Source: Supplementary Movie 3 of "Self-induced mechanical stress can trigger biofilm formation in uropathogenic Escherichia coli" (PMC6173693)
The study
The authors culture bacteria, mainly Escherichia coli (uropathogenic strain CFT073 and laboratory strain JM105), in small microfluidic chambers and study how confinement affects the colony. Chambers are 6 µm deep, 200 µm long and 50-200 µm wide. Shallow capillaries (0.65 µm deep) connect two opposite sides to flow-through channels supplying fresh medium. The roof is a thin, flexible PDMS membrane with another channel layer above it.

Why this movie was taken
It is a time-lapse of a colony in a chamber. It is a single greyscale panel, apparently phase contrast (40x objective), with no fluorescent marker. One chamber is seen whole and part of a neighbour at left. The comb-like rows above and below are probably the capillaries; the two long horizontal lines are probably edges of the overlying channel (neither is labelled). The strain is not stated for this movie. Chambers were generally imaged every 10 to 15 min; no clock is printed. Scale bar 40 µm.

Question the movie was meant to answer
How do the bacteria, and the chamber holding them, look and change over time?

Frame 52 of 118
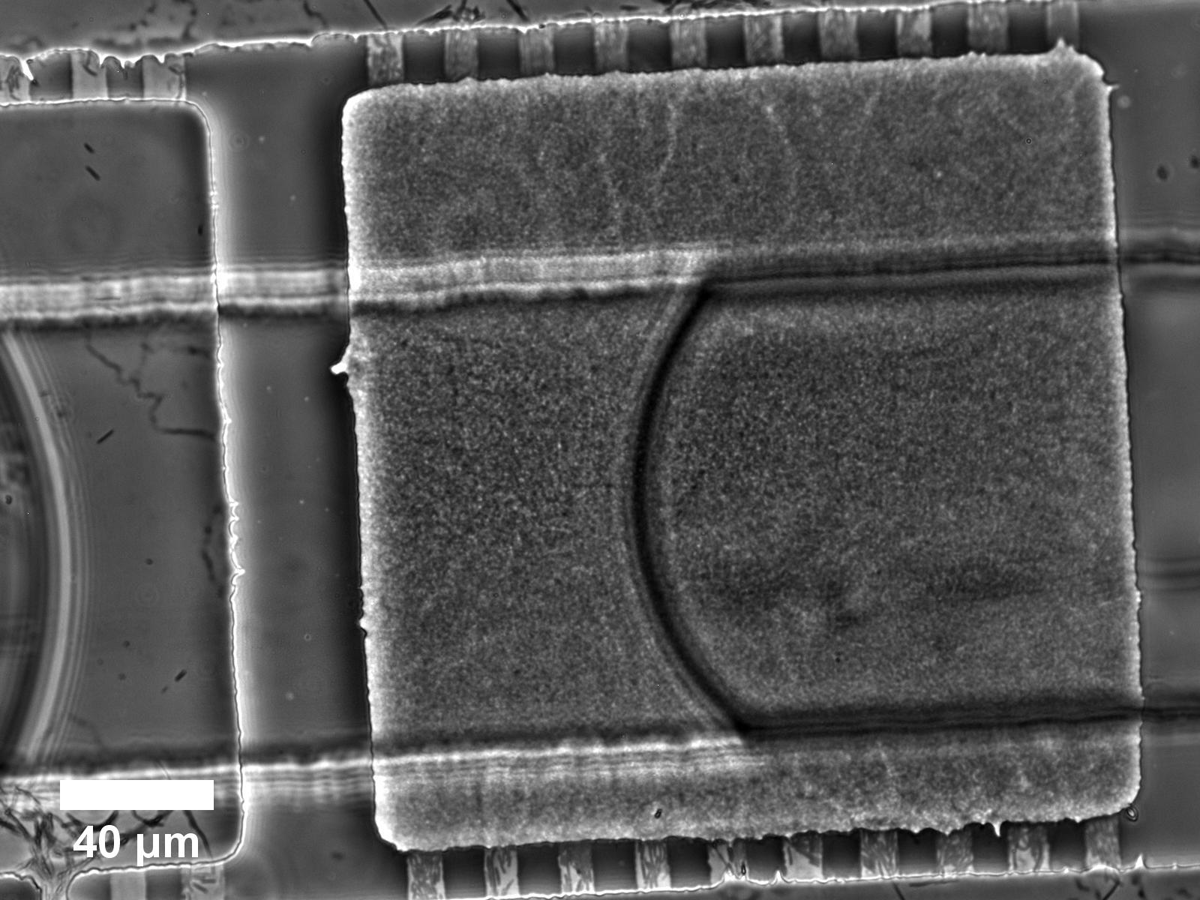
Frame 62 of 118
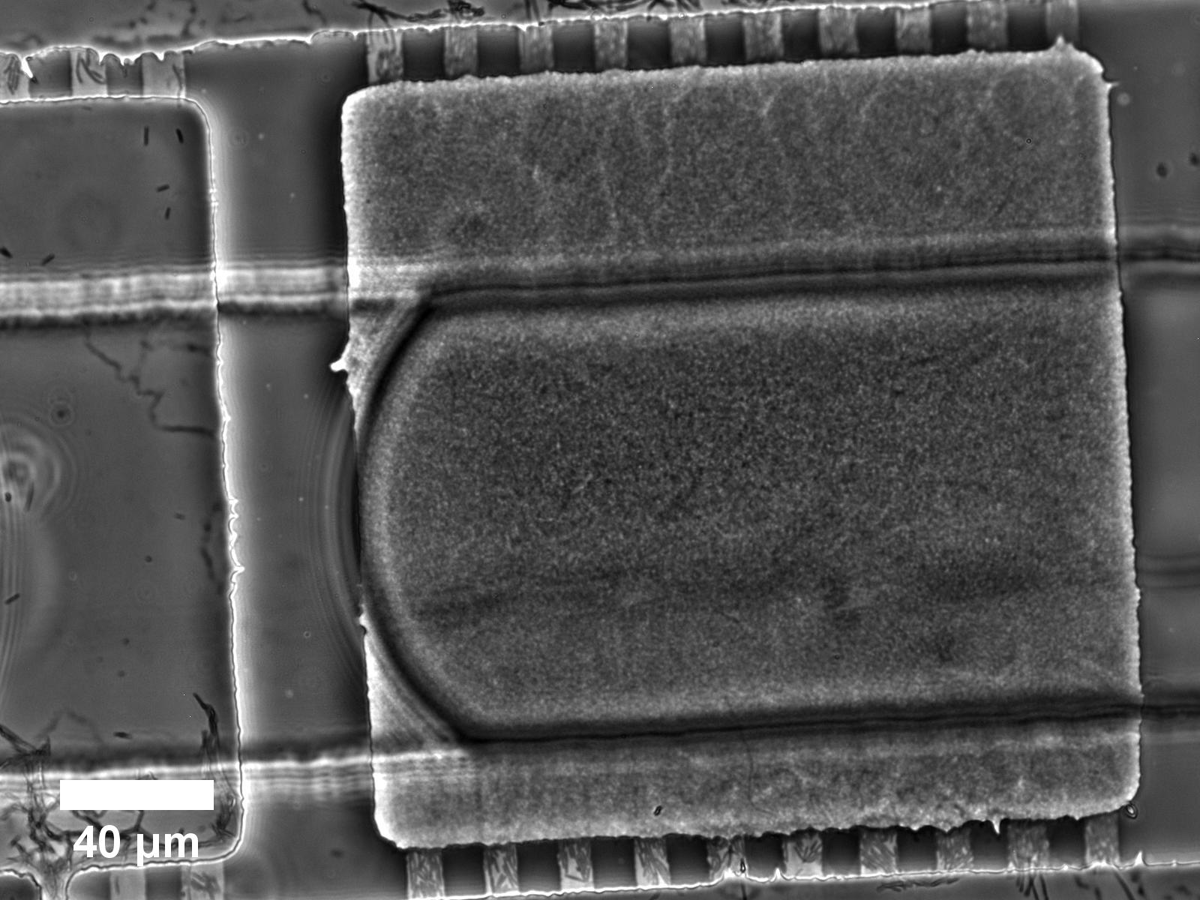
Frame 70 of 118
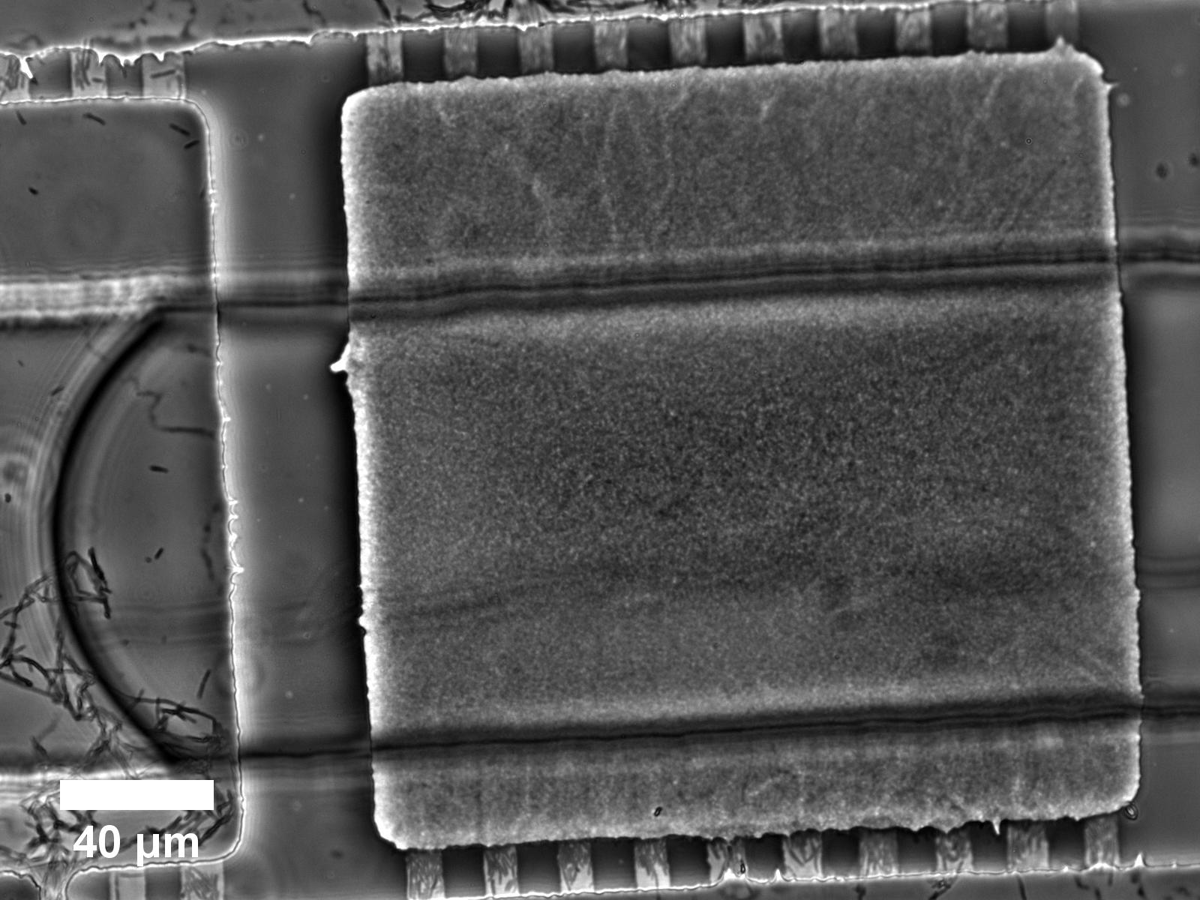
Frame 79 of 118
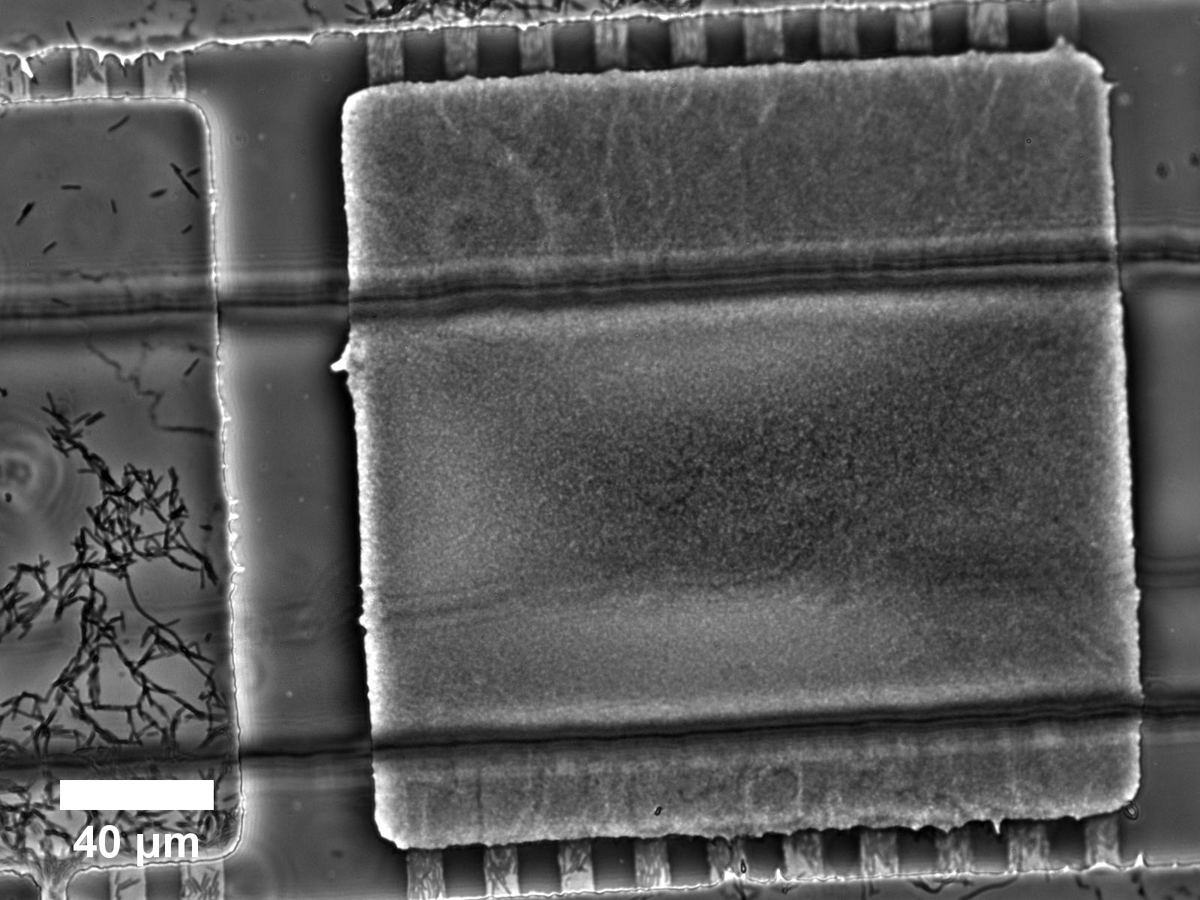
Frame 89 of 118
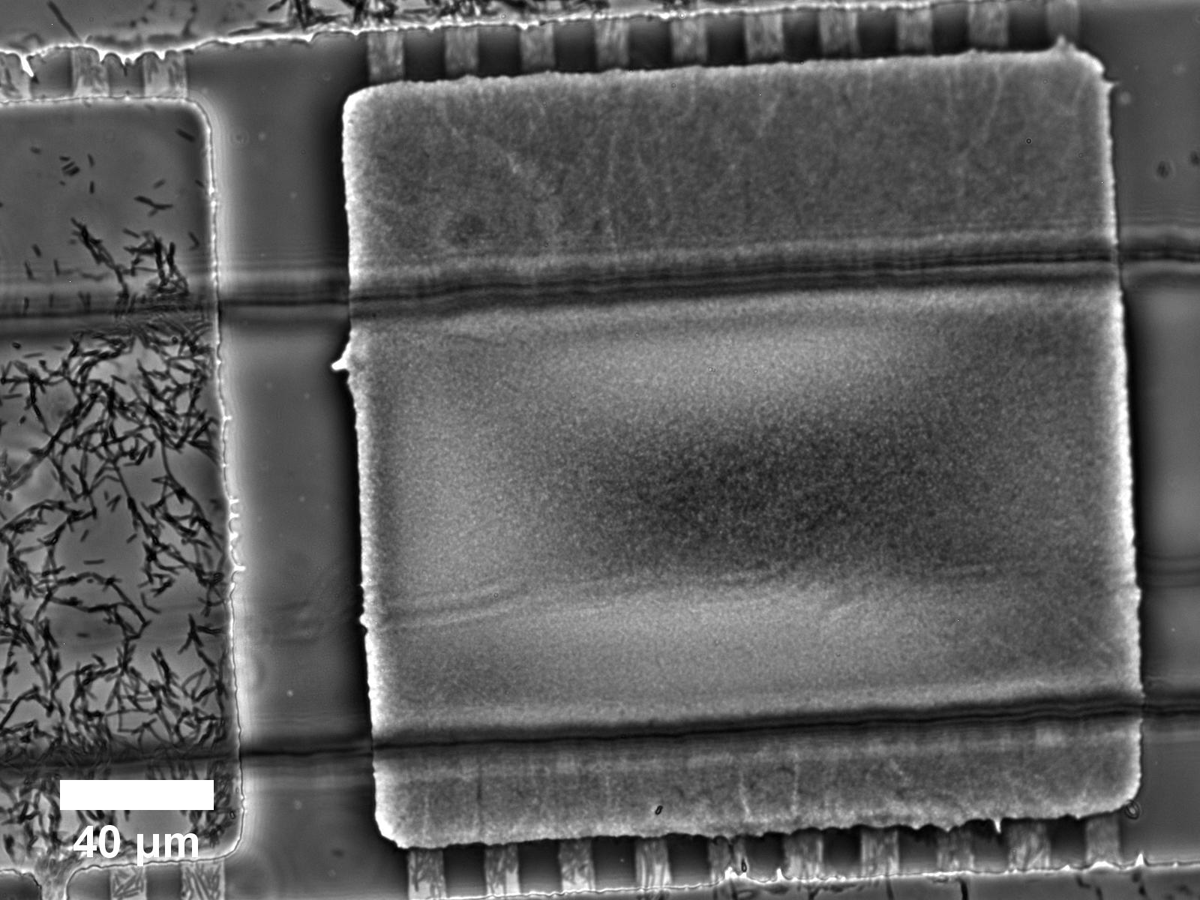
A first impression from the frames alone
The packed colony probably inflates its flexible roof into a dome, and the bulge may begin before frame 63. Seen: smooth bright zones build one-way along both overlying-channel edges and the left wall, then on the right, until they enclose a shrinking dark oval. The strips outside the channel change little and the side walls stay straight. Also seen: in frames 51-62 the colony uncovered behind the second front already has a brighter margin along the channel edge, so the onset in frames 63-70 may be when the pattern became visible, not when it began. Known: a clamped thin membrane under load bows most at its centre. Inference: growth pressure lifts the roof. The floor-filling neighbour under the same channel lacks the pattern, which argues against a shared change in overhead pressure. Height and force are not measured.

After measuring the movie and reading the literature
Packed bacteria push their flexible roof upward
In the one packed chamber filmed, the thin part of the roof bows upward and acts like a lens, which the paper already reports with what appears to be a still of this same chamber; faint brightening along the channel edges probably starts several frames before frame 63, but that timing is only weakly supported.

What cannot be tested comes first. Neither roof height nor force is measured in this movie, and no growth-arrested packed chamber is shown. All pixel results come from one chamber.

Within that limit the shading is real. After packing, smooth bright zones grow along both channel edges and the left wall, later on the right, and close around a dark oval. Dark pixels fall from 60% of the thin-roof area at frame 70 to 6% at frame 117. Strips outside the channel hardly change, and the neighbour under the same channel lacks the pattern. Brightness steps at frames 103 and 118 affect the whole field. Bare wall under the channel does drift, by about 5-20 units against roughly 90 over the colony.

Roof doming is the best explanation. Of the five other movies, only Movie 2 follows a roof through time, and there the colony top rises about 6 um at its centre in two hours. Movie 4 and Supplementary Fig. 6 show domed colonies without time.

How the dome makes light and dark is unsettled. Fading texture in the bright zones fits roof tilt, but modelled height accounts for the images as well as or better than slope.

The idea that the bulge begins before frame 63 is plausible but weak. Three of four datable margin windows turn upward at frames 53-54.5; the fourth gives 50 and is hardly better than a straight line. One of two bare-wall controls also rises, at less than half the rate. I earlier argued that margins at frame 62 were equal wherever the front had passed; finer bins show they are not, although they are not ordered by time since uncovering. The front is therefore unlikely to cause the main bulge, but it may touch the onset measurement. The rim at frames 46-54 is nearly constant and resembles rims on bare wall, so it is not evidence of a bulge by itself.

The main result is not new. The text cites this movie for roof shape. Supplementary Fig. 4a appears to be a still of this chamber, with the same spur, channel position and dark oval, and its legend names the lens effect. Calibration and displacement over time are in Supplementary Figs 1 and 3; the latter shows roofs already displaced at its first time point after filling. Reading growth pressure from a deforming chamber is also known in yeast (PMC11809470). Only a tentative onset frame remains. Height maps with constant fluid overhead would test it.

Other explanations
1. The moving fronts, or the fluid overhead, cause the bulge or its appearance. Against: growth continues for about 50 frames after the front has left, the neighbour lacks it, and margins at frame 62 are not ordered by time since uncovering. For a lesser role: the bare upper wall edge also brightens slightly after the front. About 4% as main cause; a small effect on the onset measurement, perhaps 35%. The fluids are unlabelled; air on the dark-edged side is my inference.
2. Focus, lamp or display drift. Against: outside strips and neighbour do not share it; steps at 103 and 118 are global. Under 1% for the main pattern.
3. Colony density or thickness with a flat roof. Against: confinement to the thin roof, and side views in other chambers. About 2%. Thickness of a domed colony as the optical cue stays open.
4. The rim at frames 46-54 is already the bulge. Against: nearly flat in time, similar rims on bare wall. About 20%.

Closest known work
PMC6173693 (source, opened): same doming and same lens-effect reading, apparently the same chamber, plus height and pressure elsewhere. Left over: only a tentative onset frame. PMC11809470 (opened, passages): confined yeast deform an elastic PDMS chamber and growth pressure is read from lateral deformation, with height calibrated by quantitative phase imaging; different organism and optics. PMC6190036 (not opened, listing only): PDMS membrane deformation measured by image processing, no cells.

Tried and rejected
Ordinary bootstrap for onset was replaced by a block bootstrap because residuals are correlated. The x 740-800 windows open at frame 53, so they cannot date an onset. The 'equal margins at frame 62' argument was narrowed after finer bins. Height versus slope did not favour slope. The rim at frames 46-54 was rejected as stand-alone proof. Six of ten literature searches were used; three returned mostly irrelevant papers, so absence there means little.

